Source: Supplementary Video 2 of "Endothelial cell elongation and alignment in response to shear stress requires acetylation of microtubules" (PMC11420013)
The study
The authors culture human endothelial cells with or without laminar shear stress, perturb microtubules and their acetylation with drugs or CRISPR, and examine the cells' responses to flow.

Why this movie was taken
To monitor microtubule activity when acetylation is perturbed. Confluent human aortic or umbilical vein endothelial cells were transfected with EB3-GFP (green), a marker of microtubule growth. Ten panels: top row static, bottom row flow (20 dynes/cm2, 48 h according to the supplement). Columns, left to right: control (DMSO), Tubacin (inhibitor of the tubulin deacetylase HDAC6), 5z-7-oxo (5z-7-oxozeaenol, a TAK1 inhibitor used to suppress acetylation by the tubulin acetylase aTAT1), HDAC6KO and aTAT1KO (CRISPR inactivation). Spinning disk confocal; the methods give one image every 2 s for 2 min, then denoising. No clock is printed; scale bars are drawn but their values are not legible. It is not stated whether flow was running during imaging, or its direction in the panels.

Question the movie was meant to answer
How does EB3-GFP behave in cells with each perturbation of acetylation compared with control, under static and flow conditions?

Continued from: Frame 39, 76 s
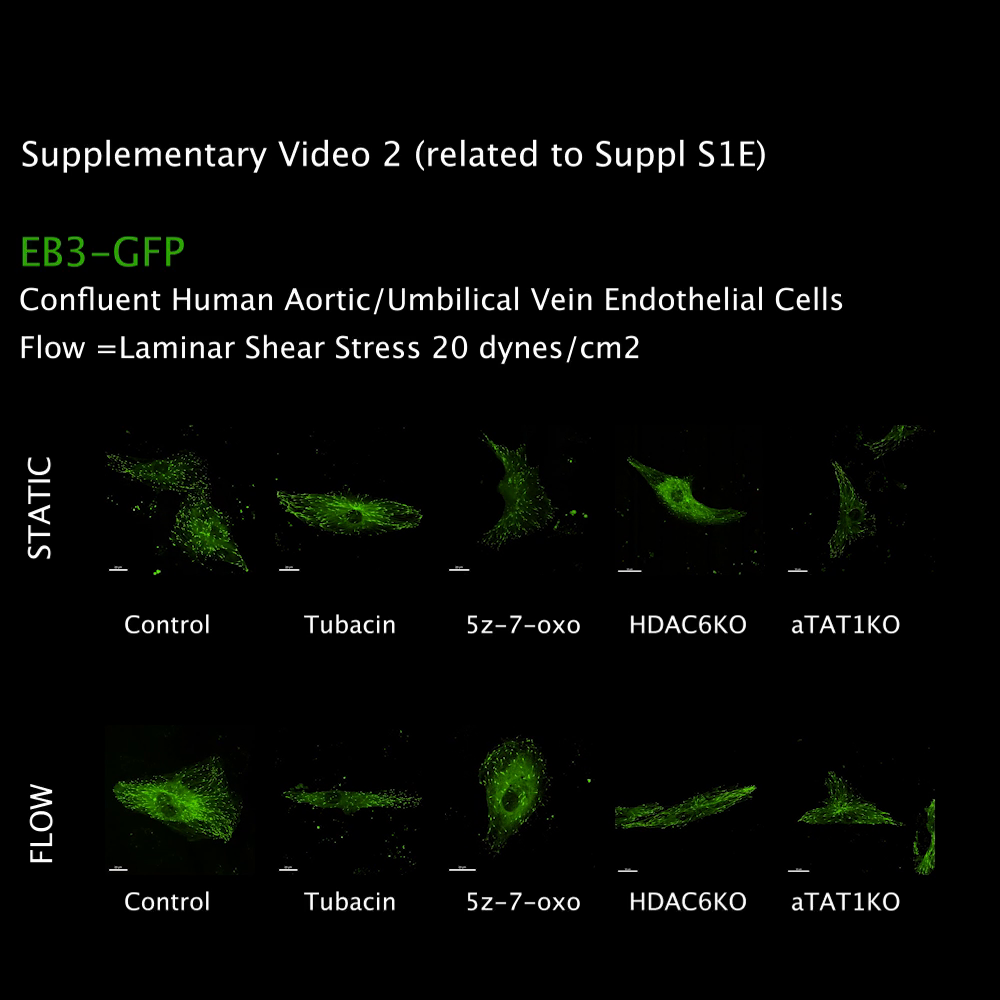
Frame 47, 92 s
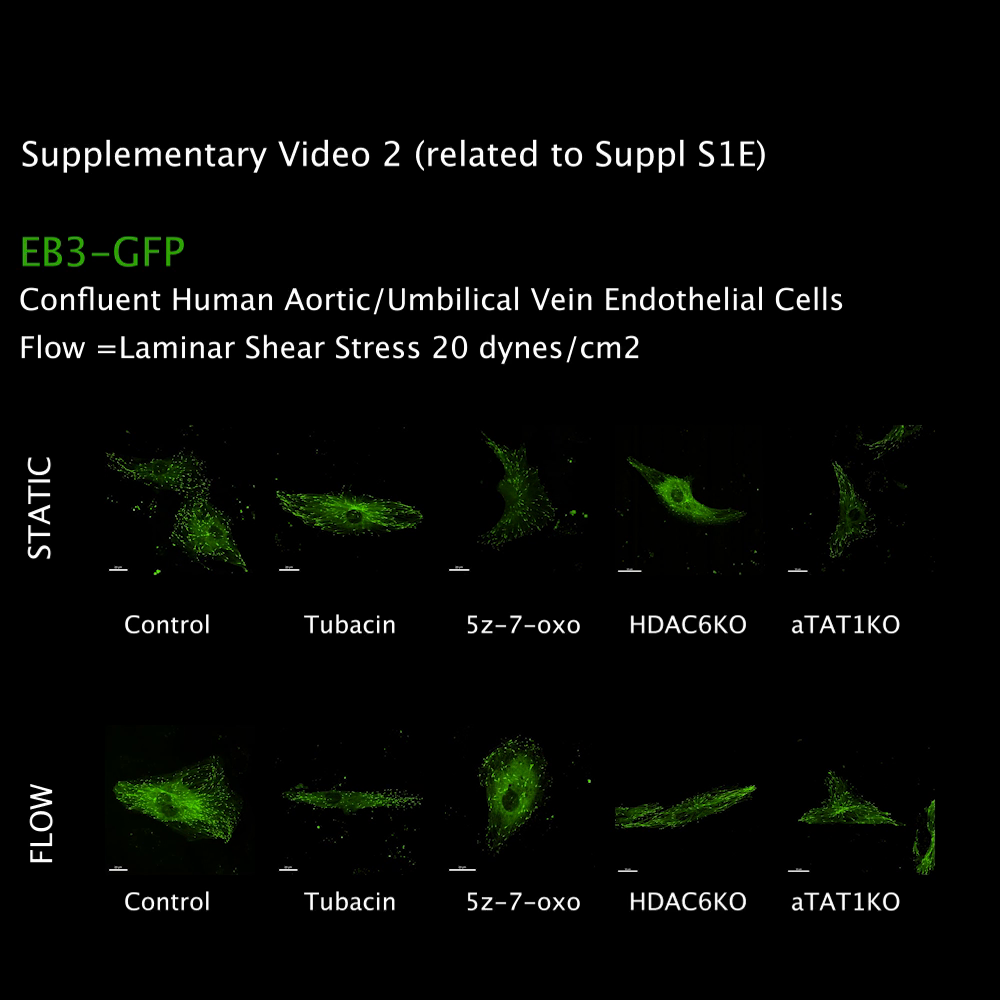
Microtubule growth continues at steady state, and successive plus ends in the flow control cell keep using similar paths. Near its upper corner, comets line up in curved files, suggesting that several tips follow shared guides, possibly existing microtubules or actin bundles, neither of which is labelled. Comets still crowd the lower corner, and the flap persists while the outline holds. The streak along the upper nuclear edge is also still there, far longer than the several seconds over which individual comets can be recognised, so a lasting bundle or route remains the better explanation.

In the static Tubacin cell, comets still radiate from beside the nucleus and curve along the margin at one end. The flow Tubacin nucleus stands out more clearly as a dark oval, perhaps through a slight focus change, but comets still run lengthwise toward both ends. Growth thus persists under HDAC6 inhibition, at speeds within the range of the two control panels, while tips in both HDAC6KO cells still creep.

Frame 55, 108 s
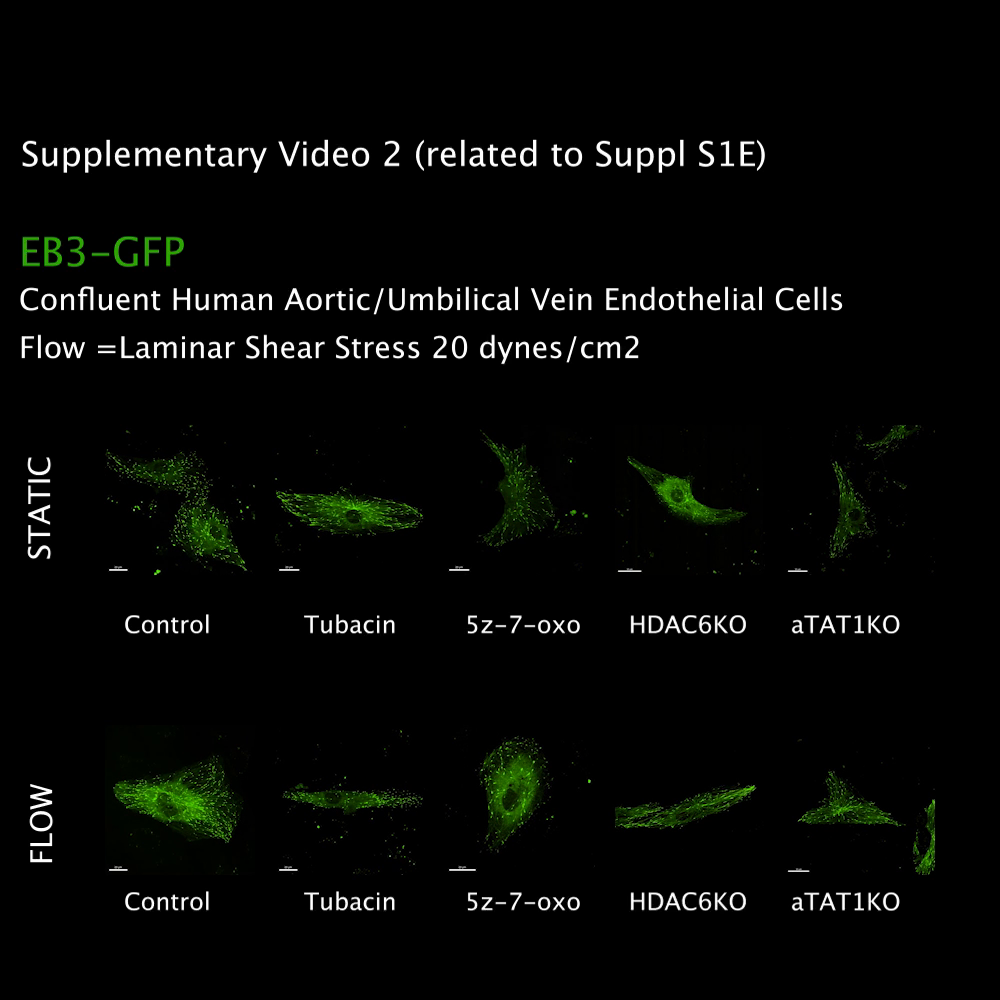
Microtubules keep replacing their growing ends at steady state, and the flow control cell now shows that not every local alignment of tips lasts. The curved files of comets near its upper corner have given way to shorter, more scattered streaks, so shared guides there are less certain than I suggested at 92 s; a brief group of tips growing in parallel would explain them as well. The fan, the comet-rich lower corner and the flap persist. The streak along the upper nuclear edge is still visible, but brighter EB3 signal beside the nucleus now makes it look like part of a loop. The rounded part may be a separate perinuclear structure or a slight change of focus.

In the flow aTAT1KO cell, comets still spread from a central focus into the arms, so radial organisation survives the intended loss of acetylation. All ten panels keep producing comets without obvious decline, but similar abundance does not mean similar speed, since HDAC6KO tips remain the slowest.

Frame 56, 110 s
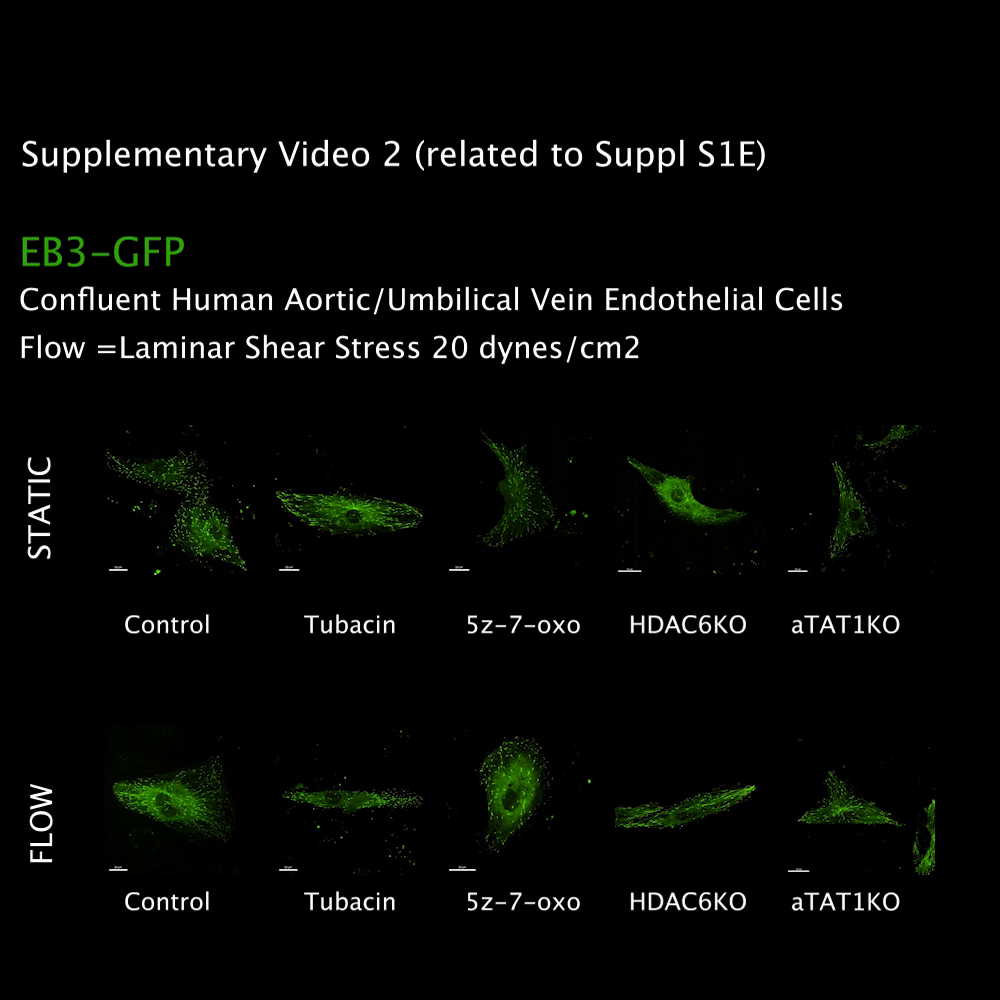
The flow control cell has not changed in these 2 s: its panel has started again from the opening of its recording. Every comet, the darker areas of the nucleus, the dim lower corner, the faint flap and the particles outside match the first frame of the movie and share almost nothing with the frame just before. The dim edge is therefore the cell as it looked at the start, before the thin edge brightened, and not a loss of growing ends, a new focus change or a response to flow. Fewer bright comets here cannot be read as reduced growth, and the replay adds no new time to this cell's record.

The streak along the upper nuclear edge is present in the replayed frame too, as it was at the opening. The other nine panels run on normally. The static Tubacin array, the flow Tubacin cell's lengthwise comets and the slow HDAC6KO tips all persist.

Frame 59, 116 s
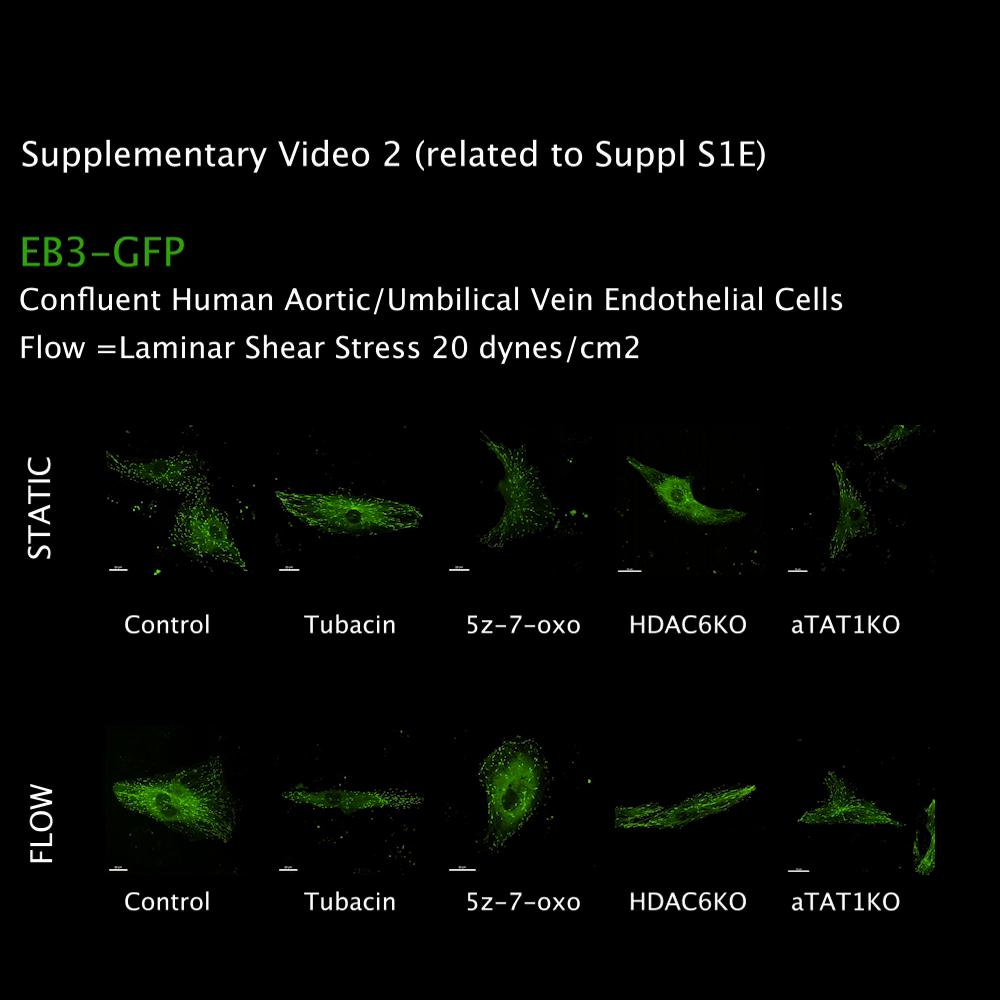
Microtubules in the flow control cell are seen growing here for a second time, because this panel is replaying its opening seconds. The frames match those from 2 to 6 s comet for comet, so the brightening of the spread edge and lower corner repeats the settling seen at the start. It is neither a recovery from arrest nor a burst of rescues, and it proceeds gradually, frame by frame. The replay is useful only in showing that the edge brightens while the cell body stays even, which again points to focus on the thin periphery rather than to more tips throughout the cell.

The other nine panels continue with new frames and keep their comets and layouts. No perturbation has visibly abolished plus-end growth over nearly two minutes. Speed is not the same everywhere, however: HDAC6KO tips remain the slowest, whereas Tubacin and 5z-7-oxo tips stay within or near the control range.

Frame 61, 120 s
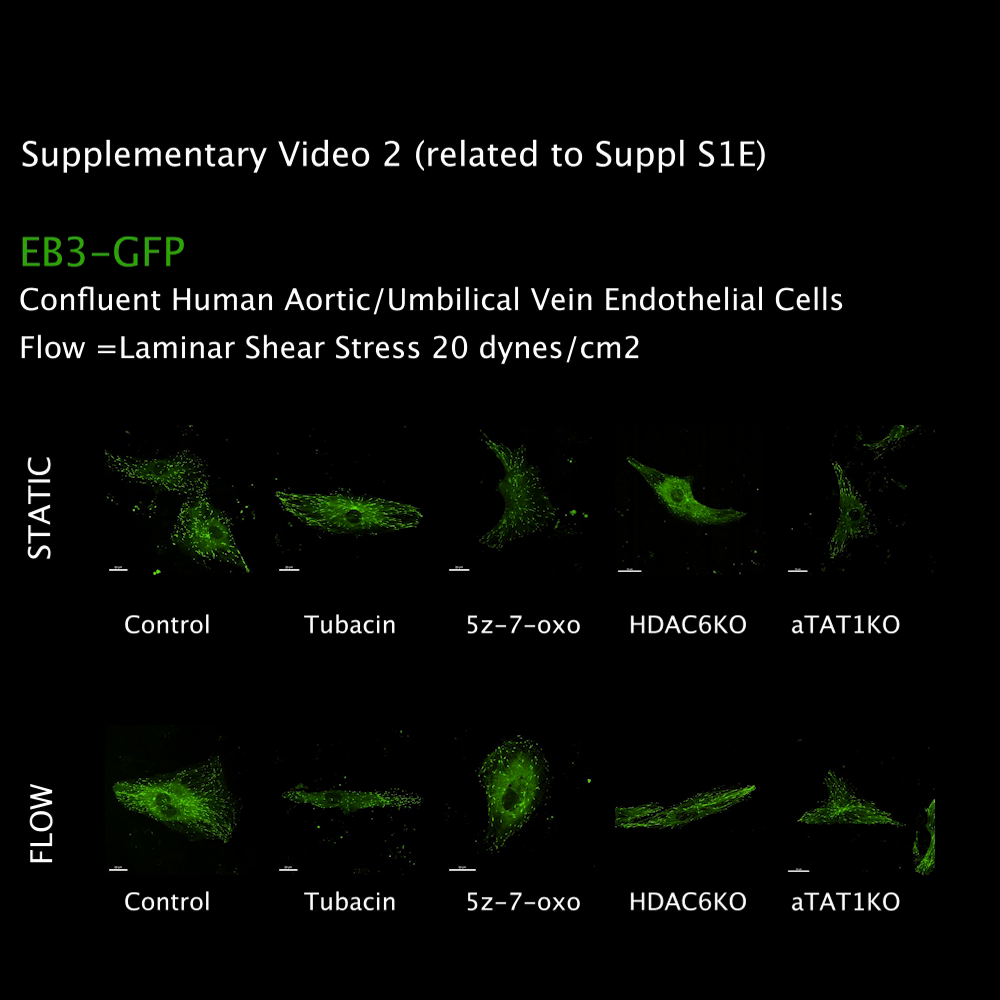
The control cells give no new information here, because both control panels are replays. The flow control panel now repeats 8 to 10 s, where its comets are still growing into the spread edge as the corner brightens. The static control panel returns to its own opening at 118 s, so the brighter EB3 signal along its narrow tail is the tail as it was at the start and not a new gathering of tips.

The treated cells do run on to the end. Static Tubacin comets still radiate from beside the nucleus and curve into the margin at one end, and flow Tubacin tips still grow lengthwise toward both ends.

After two minutes, neither raising nor lowering acetylation, if the treatments worked, has visibly abolished plus-end growth, with or without flow. HDAC6KO tips nevertheless advance two to four times more slowly than the matching controls, while Tubacin tips do not. EB3 cannot show whether older, acetylated lattice became more stable, and with one or two cells per condition the slowing needs more cells, a known frame interval in every panel and a check of acetylation.

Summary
Endothelial microtubules grow at plus ends, where EB3 binds newly added lattice and leaves as it matures. Acetylation instead accumulates on older lattice through aTAT1 and is removed by HDAC6. Cells in all ten conditions kept making EB3 comets while largely holding their shapes, so individual tips turned over within lasting arrays. Tips grew outward from beside the nucleus in the static control and Tubacin cells. They grew lengthwise toward both ends in the flow Tubacin and HDAC6KO cells. In the flow control cell, the lower corner brightened more than threefold over about the first 36 s while the cell body stayed even, so the thin edge probably settled into focus.

Some abrupt changes are not biology. The flow control panel restarts at 110 s and the static control panel at 118 s. The static 5z-7-oxo panel shows its opening frame again at 62 s, and the first flow 5z-7-oxo frame matches no later one.

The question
The movie answers this partly. No perturbation abolishes plus-end growth under static or flow conditions, and radial layout also appears in the static control, so it is not specific to Tubacin.

Speed does differ between these cells. If the bars are 20 µm, which fits the nuclear size, and all panels play at 2 s per frame, tips advance at about 0.37 (static) and 0.24 µm/s (flow) in control, 0.29 and 0.34 in Tubacin, 0.43 and 0.32 in 5z-7-oxo, 0.28 and 0.19 in aTAT1KO, and only 0.10 and 0.14 in HDAC6KO. In HUVECs, other work reports microtubule growth near 11 µm/min, or 0.19 µm/s (PMC3672205). Under the same assumptions, taxol and nocodazole cells in the paper's companion movie move at 0.07 to 0.13 µm/s and its controls at about 0.35, so the HDAC6KO values fall in the drug-slowed range.

The movie does not settle whether HDAC6 loss causes this. Each condition has only one or two cells, expression and focus vary, and the frame interval is not printed. The differences between the other conditions could be variation between cells. Comet lifetime, acetylation and the stability of older microtubules are not resolved.

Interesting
1. HDAC6KO tips are slow in both panels, but Tubacin tips are not. HDAC6 protein may matter beyond its deacetylase activity, or these cells may carry more lattice-bound EB3 or play at another rate. I am confident of the slow movement on screen and unsure of its cause. Tracking many knockout cells rescued with active or catalytically dead HDAC6, at matched EB3 levels, would test this.

2. A curved EB3 streak follows the flow control cell's upper nuclear edge throughout, outlasting individual comets. It could be a perinuclear bundle or a route from the Golgi. I am fairly sure that it persists and unsure of its identity. Imaging through depth with Golgi, centrosome and tubulin markers would help.

3. Comets crowd the flow control cell's lower corner and run along the margins of the static Tubacin and flow 5z-7-oxo cells. Growing tips may be guided to adhesions or bend along the cortex. My confidence is moderate for the pattern, since focus exaggerates the corner, and low for the mechanism. Tracking tips with paxillin, actin and membrane labels, before and after adhesion disruption, would test both.

